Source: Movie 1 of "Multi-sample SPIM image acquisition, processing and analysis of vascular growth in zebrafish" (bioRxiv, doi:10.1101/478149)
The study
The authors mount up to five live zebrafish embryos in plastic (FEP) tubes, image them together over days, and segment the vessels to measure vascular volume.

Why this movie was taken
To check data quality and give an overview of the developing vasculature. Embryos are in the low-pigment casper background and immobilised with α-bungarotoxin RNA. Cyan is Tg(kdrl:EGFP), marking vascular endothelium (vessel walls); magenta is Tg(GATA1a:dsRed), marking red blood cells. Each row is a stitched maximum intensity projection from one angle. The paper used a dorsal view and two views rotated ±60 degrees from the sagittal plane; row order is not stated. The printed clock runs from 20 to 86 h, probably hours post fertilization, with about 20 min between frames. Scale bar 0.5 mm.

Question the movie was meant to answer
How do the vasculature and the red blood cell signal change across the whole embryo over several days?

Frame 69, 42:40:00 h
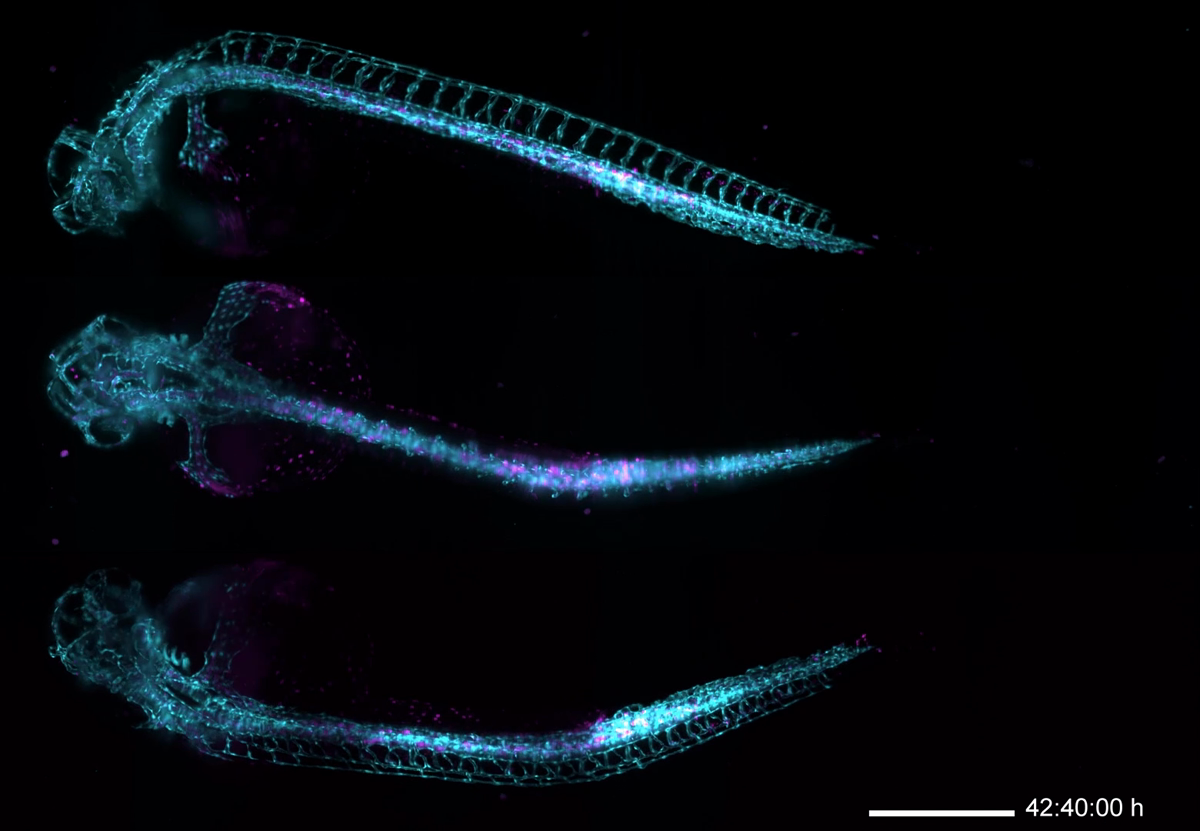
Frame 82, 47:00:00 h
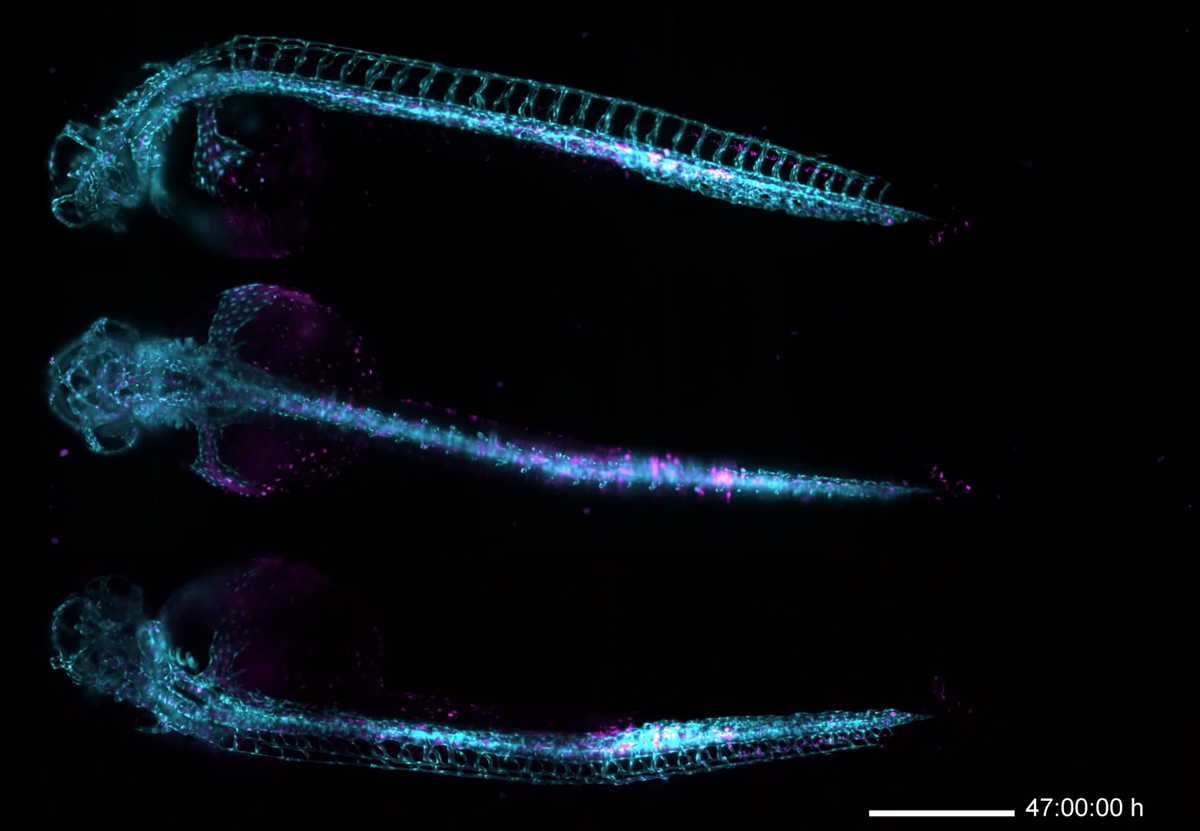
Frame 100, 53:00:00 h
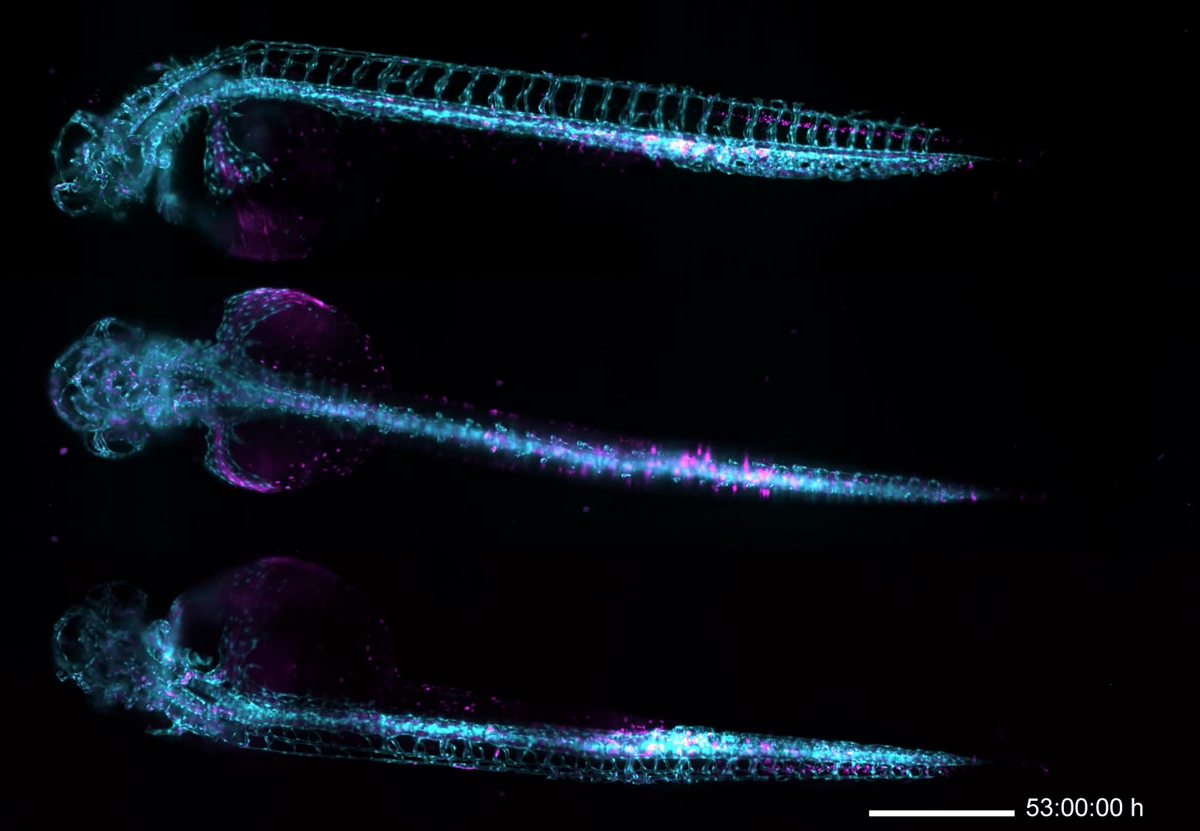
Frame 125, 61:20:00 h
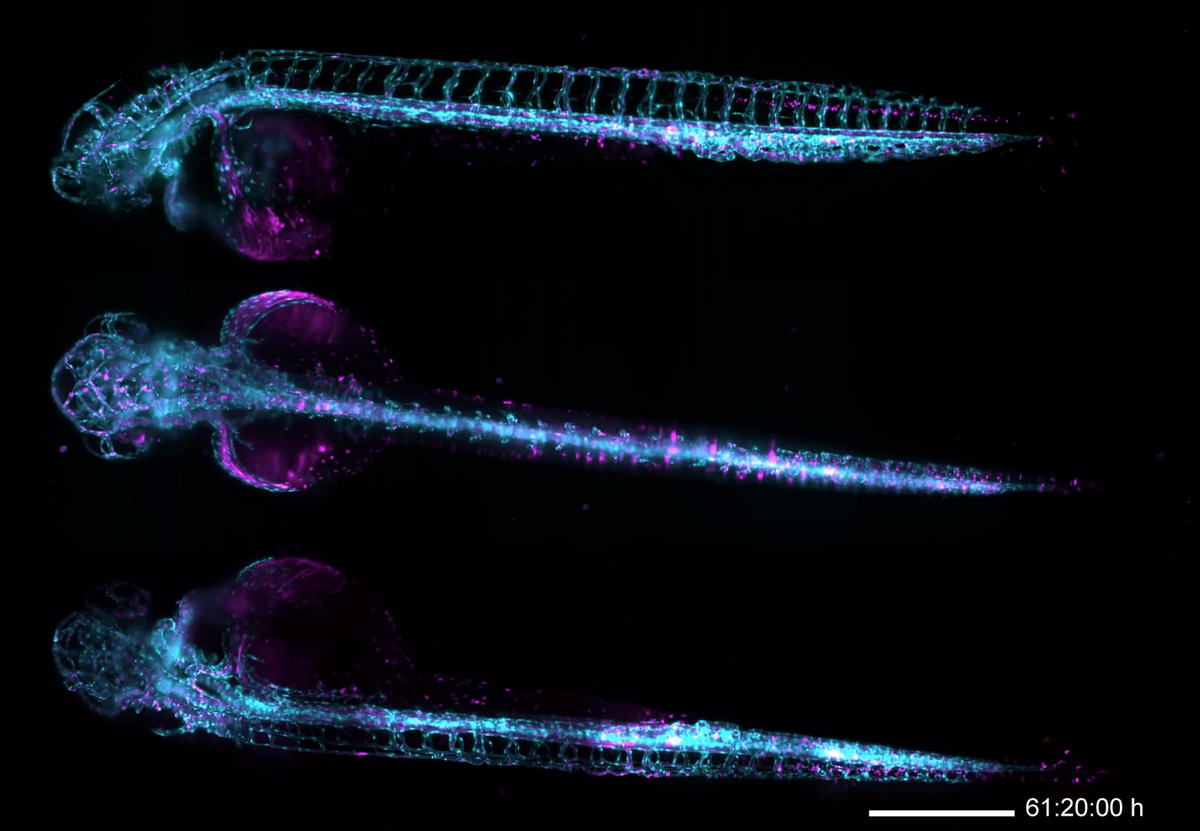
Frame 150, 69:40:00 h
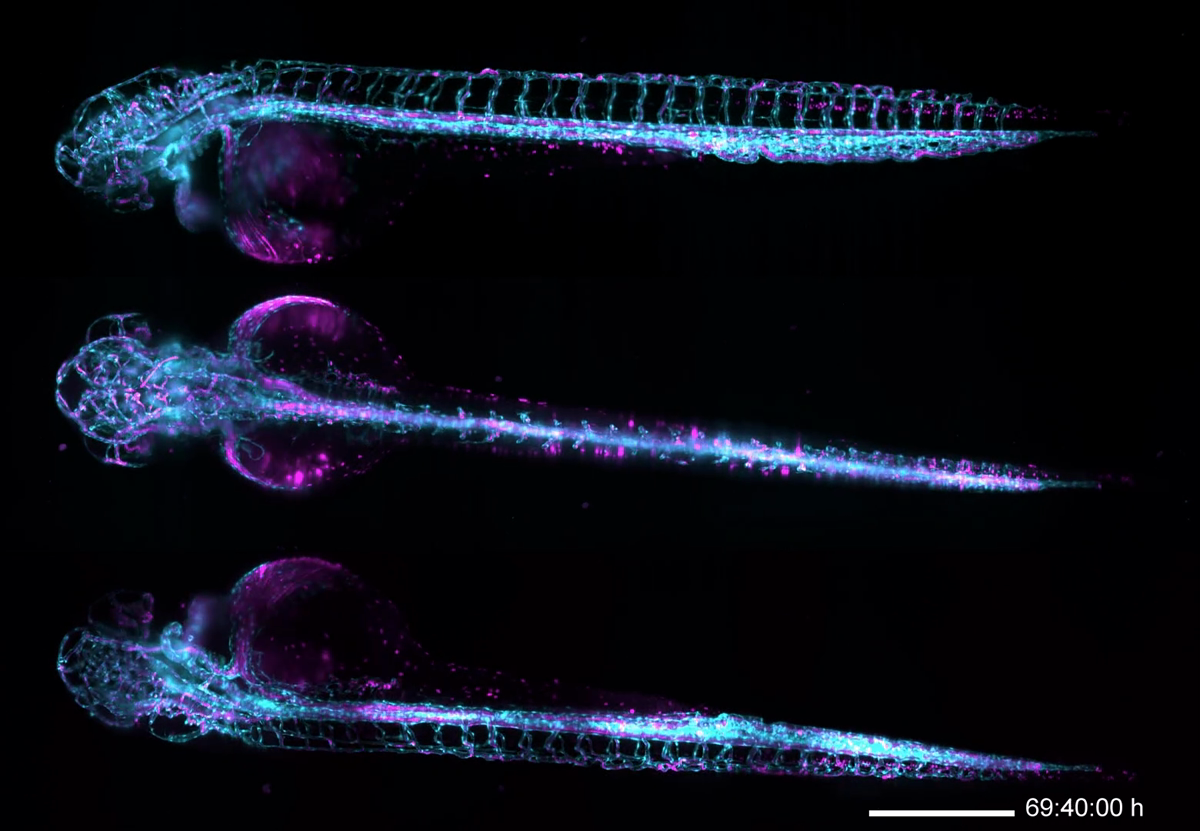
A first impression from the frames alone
A stationary row of dsRed cells runs off the vessels in the tail, with a front limit close to the trunk–tail junction. Seen: faint dsRed spots appear between tail intersegmental vessels from about 40 h, become a row extending toward the tip by 53 h, and keep their places to the end. In the clearest side view the row starts over the caudal plexus, with no comparable row in the trunk. Inference: the restriction to the tail is unexplained, because xanthophores or autofluorescence would be expected in the trunk too. Candidates are cells derived from gata1-positive progenitors of the posterior blood island that have moved dorsally, macrophages carrying red cell debris, or ectopic reporter activity in cells along the horizontal myoseptum or lateral line.

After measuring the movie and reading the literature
Blood-cell reporter likely lights tail spinal cord cells
In all three zebrafish filmed, a red reporter meant for blood cells also marks a row of cells outside the tail vessels, about level with the lower spinal cord; they may be nerve cells already known to switch on a related gata1 reporter, but no test of cell type was possible and the tail bias is unexplained.

What is missing comes first: these movies hold no neuronal marker and no dsRed-negative fish, so what the cells are cannot be tested here.

The red reporter is meant to show red blood cells. From about 41 h in the main embryo, red spots also appear in the tail between the intersegmental vessels. Counts go from one or two at 33-40 h to 19 at 53 h and 29 at 61 h, mostly in the last 0.7 mm before the tail reference. In vessel-free gaps red reaches 35-37 in the tail and about 1 in the trunk, without a matching green peak.

The row is present in 3 of 3 embryos. One further embryo shows it from 46 h; the other, curled earlier, by 66 h. They are siblings from one experiment. The forward limit is graded rather than sharp. It shifts forward in embryos 1 and 2 and partly retreats in embryo 3, and tail growth contributes. Embryo 3 also has a weak red bump at the same height in the trunk before the tail row appears, so the restriction may be one of brightness.

Fixed position was measured in embryo 1 only. The pattern moves with the vessels over short intervals (r=0.92-0.97), and a kymograph shows parallel tracks to about frame 153. The lag test failed beyond nine frames because the vessels repeat.

Where are the cells? In all three embryos they lie about halfway between the dorsal vessel and the aorta, above short horizontal vessels resembling the parachordal chain. In embryo 1 the pattern matches from opposite sides, r=0.77-0.86. That suggests deep cells, although symmetric pairs could also match. The spinal cord is unlabelled, so its involvement is inferred.

The reader's broad idea of ectopic reporter activity is favoured; lateral line or myoseptum is disfavoured, and no cells were seen streaming from the blood island. The nearest paper I opened reports that Tg(-8.1gata1:gata1-EGFP) labels Kolmer-Agduhr and some V2b neurons. I give spinal cord cells 70% and those neurons 50%. That precedent does not predict a tail bias, whose cause is untested. Red-only autofluorescence remains open.

The source text does not mention the cells; Fig. 2A shows similar spots. Because dsRed trains its vessel segmentation, they could mislabel some voxels, which was not tested. This is a reproducible caution about a reporter, and probably a new instance of a known property.

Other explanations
1. Other ectopic reporter activity near the midline, e.g. notochord edge: about 10%, not excluded.
2. Red-only autofluorescence (any tissue): about 8%. No green counterpart, but no dsRed-negative control; not excluded.
3. Lateral line, myoseptum, pigment or skin: about 5%. Against: height above parachordal-like vessels (3 of 3 embryos) and match from opposite views (1 embryo). Symmetric left-right pairs are not strictly excluded.
4. Posterior blood island progenitors moved dorsally: about 4%. Spots brighten in place and no stream was seen by eye, but moves completed within 20 min would be missed; untested by tracing.
5. Macrophages with debris: about 2%. Order kept for hours; the red spots in the tail fin that do change position are separate.
6. Display, stitching or bleed-through: about 1%; three embryos, gap-only measurement, cells move with tissue.
Trunk row hidden by depth is a rival for the tail bias only: midline aortic dsRed stays visible in the trunk, but embryo 3's weak trunk bump means a dim trunk row is possible.

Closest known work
Nearest opened: PMC5884927 (passages). Same: a gata1-driven reporter outside blood, in ventral spinal neurons just above the notochord. Differs: Tg(-8.1gata1:gata1-EGFP), shown at 30 h, cells counted at somites 6-10. Left as new: a similar-looking row in the gata1:dsRed line, its tail bias and its 41-46 h onset in 3 embryos, with identity unproven.
PMC7581942 (passages): KA review, repeats gata1-EGFP in the V2b region.
PMC6451323 (passages): published source, silent on these cells.
PMC3382625, PMC3857185 (not opened): use gata1:dsRed as a blood marker. Batista 2008, Kobayashi 2001 and Traver 2003 were not read.

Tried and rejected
Fixed anterior boundary: rejected; the limit is graded, shifts, and sometimes retreats. Bleed-through, stitching, single-embryo oddity: rejected. Lag-based stationarity beyond 9 frames: failed, periodic vessels. Dorsal view: too blurred to place the row at the midline. Spot counts after ~60 h mix in blood in vessels, so gap-only intensity was used. Cross-view matching was not possible for embryos 2 and 3, which have one view each. No paper on tail-biased spinal gata1:dsRed was found in the searches, which cover titles and abstracts only.

